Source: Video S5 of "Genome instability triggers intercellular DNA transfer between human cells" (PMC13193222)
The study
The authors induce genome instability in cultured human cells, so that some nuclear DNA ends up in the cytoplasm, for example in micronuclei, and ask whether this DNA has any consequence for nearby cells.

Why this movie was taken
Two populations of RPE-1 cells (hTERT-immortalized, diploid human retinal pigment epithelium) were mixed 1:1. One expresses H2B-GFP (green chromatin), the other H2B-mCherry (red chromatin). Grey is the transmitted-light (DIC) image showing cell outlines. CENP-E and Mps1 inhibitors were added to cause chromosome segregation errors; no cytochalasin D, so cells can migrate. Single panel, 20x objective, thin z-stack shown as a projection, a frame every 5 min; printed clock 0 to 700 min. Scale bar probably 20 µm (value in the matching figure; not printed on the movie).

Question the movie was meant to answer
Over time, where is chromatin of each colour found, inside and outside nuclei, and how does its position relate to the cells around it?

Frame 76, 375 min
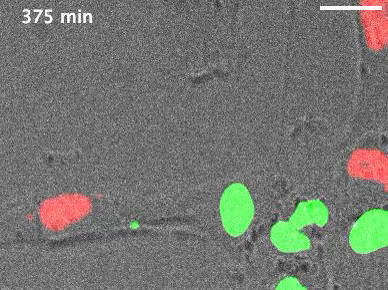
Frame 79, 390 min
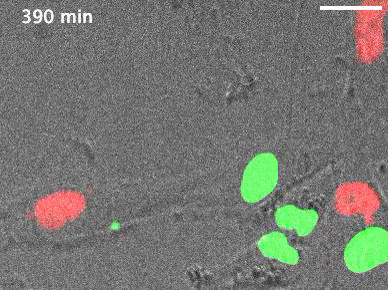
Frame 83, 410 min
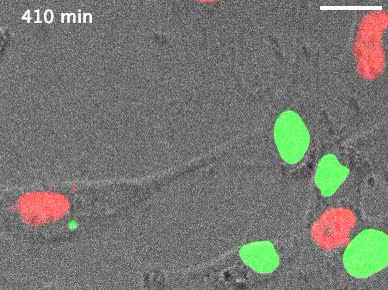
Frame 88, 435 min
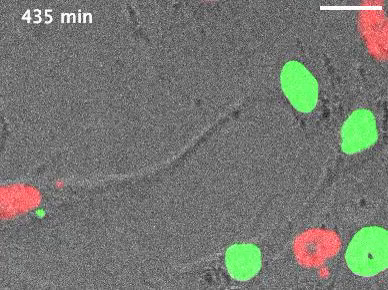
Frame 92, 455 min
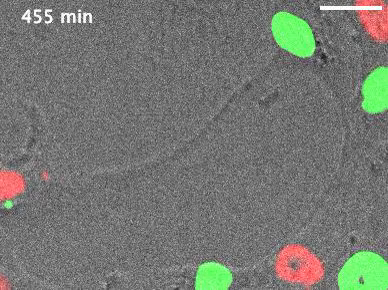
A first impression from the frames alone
An H2B-GFP chromatin body changes population and stays with an H2B-mCherry cell for about 290 min. Seen: the body lies among GFP cells at 110-205 min. From 375-410 min it moves to the mCherry nucleus while the third GFP cell crawls away. It then follows the mCherry cell through outward migration, a reversal, nuclear overlap and the passage of another GFP cell, up to 700 min. By 435 min the nearest visible GFP nucleus is more than 60 µm away (taking the bar as 20 µm). Inference: chromatin made in one living cell has been handed to a neighbour, with no dying cell in view. Projection cannot separate inside from surface-bound, and the body is lost from view at 285-335 and 465-480 min.

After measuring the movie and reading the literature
A chromatin speck moves to a neighbouring cell
In this one filmed event a small green chromatin speck, left on a thin process as a green-labelled cell crawls off, ends beside a red-labelled cell's nucleus and stays with it for over three hours; this is the event the authors made the movie to show.

Cells that missegregate chromosomes keep some chromatin in small bodies outside the nucleus. Here one green (H2B-GFP) body begins among green cells and ends beside the nucleus of one red (H2B-mCherry) cell. What cannot be tested must come first: with no membrane label or z-slices, this movie cannot say whether the body is inside the red cell, nor whether it contains DNA.

The movement itself is seen. The body is tracked from 140 to 280 min, lost at 285-340 min over a third green nucleus, and found again on a thin process behind that cell. From 345 to 390 min the green nucleus travels about 39 µm and the body 12 µm, so their distance grows from 14 to 49 µm. The body then steps 6.9 and 3.9 µm to the red nucleus. It sits 4-6 px from it at 430-460 min, with the nearest green nucleus in view about 61 µm away at 435 min, leaves the frame, and returns with the same nucleus. Sampled frames show at most one such body, which favours a single object across the gap.

Some measurements go the other way. The red nucleus drifted about 9 µm alongside the body before the jump, so the transfer may be earlier than it looks. Stepwise motion did not correlate with the red nucleus. From about 615 min the body dims while another green nucleus comes within about 5 µm. Focus does not explain the dimming. Association is therefore secure for about 210 min, not 290.

All 3 of 3 two-colour movies opened show a body ending with a cell of the other colour, by eye, but they are chosen examples without a control movie. A true change of cell is the best explanation of this one event. A tail that recoils is only a possible mechanism.

None of this is new. The paper states this very transfer and stable association, and Fig. 1F arrows the body. It adds the missing tests in other cells: a membrane label (Fig. S1C), cell outlines, density and a transwell filter (Fig. 2), and a recipient-side DNA reporter (Fig. 3). A commentary repeats the result. The remainder is detail: the figure panels skip the hidden interval and the late dimming.

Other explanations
1. Stuck to the outside of the mCherry cell, about 20% for this event. For: projection, silhouette crossing, accompanying dark DIC granule. Against: hours of perinuclear position; the paper's SunTag reporter shows cytoplasmic entry, in other cells.
2. Still inside a thin GFP-cell process, about 10%. For: DIC processes persist to about 460 min; body-GFP x-correlation 0.80. Against: GFP nuclei over 60 µm away and it returns with the mCherry nucleus.
3. Two different bodies before and after the gap, about 20%. For: about 60 min unresolved on a third GFP nucleus. Against: at most one small green body in each sampled frame, reappearing near where it vanished. This changes the donor, not the transfer.
4. Transfer earlier than 375-410 min, or body already in a recipient process, about 25%. For: 7-8 µm from the nucleus at 200-240 min, joint drift at 345-390 min. Against: merges with the third GFP nucleus in between.
5. Dead-cell debris, about 5%: no dying cell in view.
6. Late fading. Focus: mCherry edge sharpness falls only from about 0.21 to 0.16-0.18 and is near its lowest (0.16) at 700 min when the body brightens again, so a global focus shift does not explain it. Local depth, H2B loss or degradation all remain open.

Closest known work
PMC13193222 (opened): identical event, movie and interpretation. PMC13649729 (opened): commentary restating it. PMC9143920 (opened in passages): review noting DAPI-stained cargo in nanotubes of laryngeal carcinoma cells, identity unresolved; no colour-coded transfer. PMC7502055 (opened in passages): micronucleus fates in HeLa H2B-GFP; extrusion or degradation rare or never. PMC2360754 (abstract opening only): transfer through apoptotic bodies, a different route. PMC9786993 (abstract only): migrasomes on retraction fibres carry mRNA, proteins, damaged mitochondria. Left as new: nothing in the main finding; only the skipped intervals of this one movie.

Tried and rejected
Step correlation of body and nuclei: did not support co-motion with the mCherry nucleus (-0.32, -0.12) and favoured the GFP nucleus (0.56, 0.80); it is limited by 9-11 steps, pixel jitter and border clipping, and is reported as against. Automatic tracking in supplement-13 failed, so that movie is by eye only. A first focus measure returned no values; the repaired one did not support focus as the cause of late dimming, so that earlier suggestion is withdrawn. Splicing excluded.

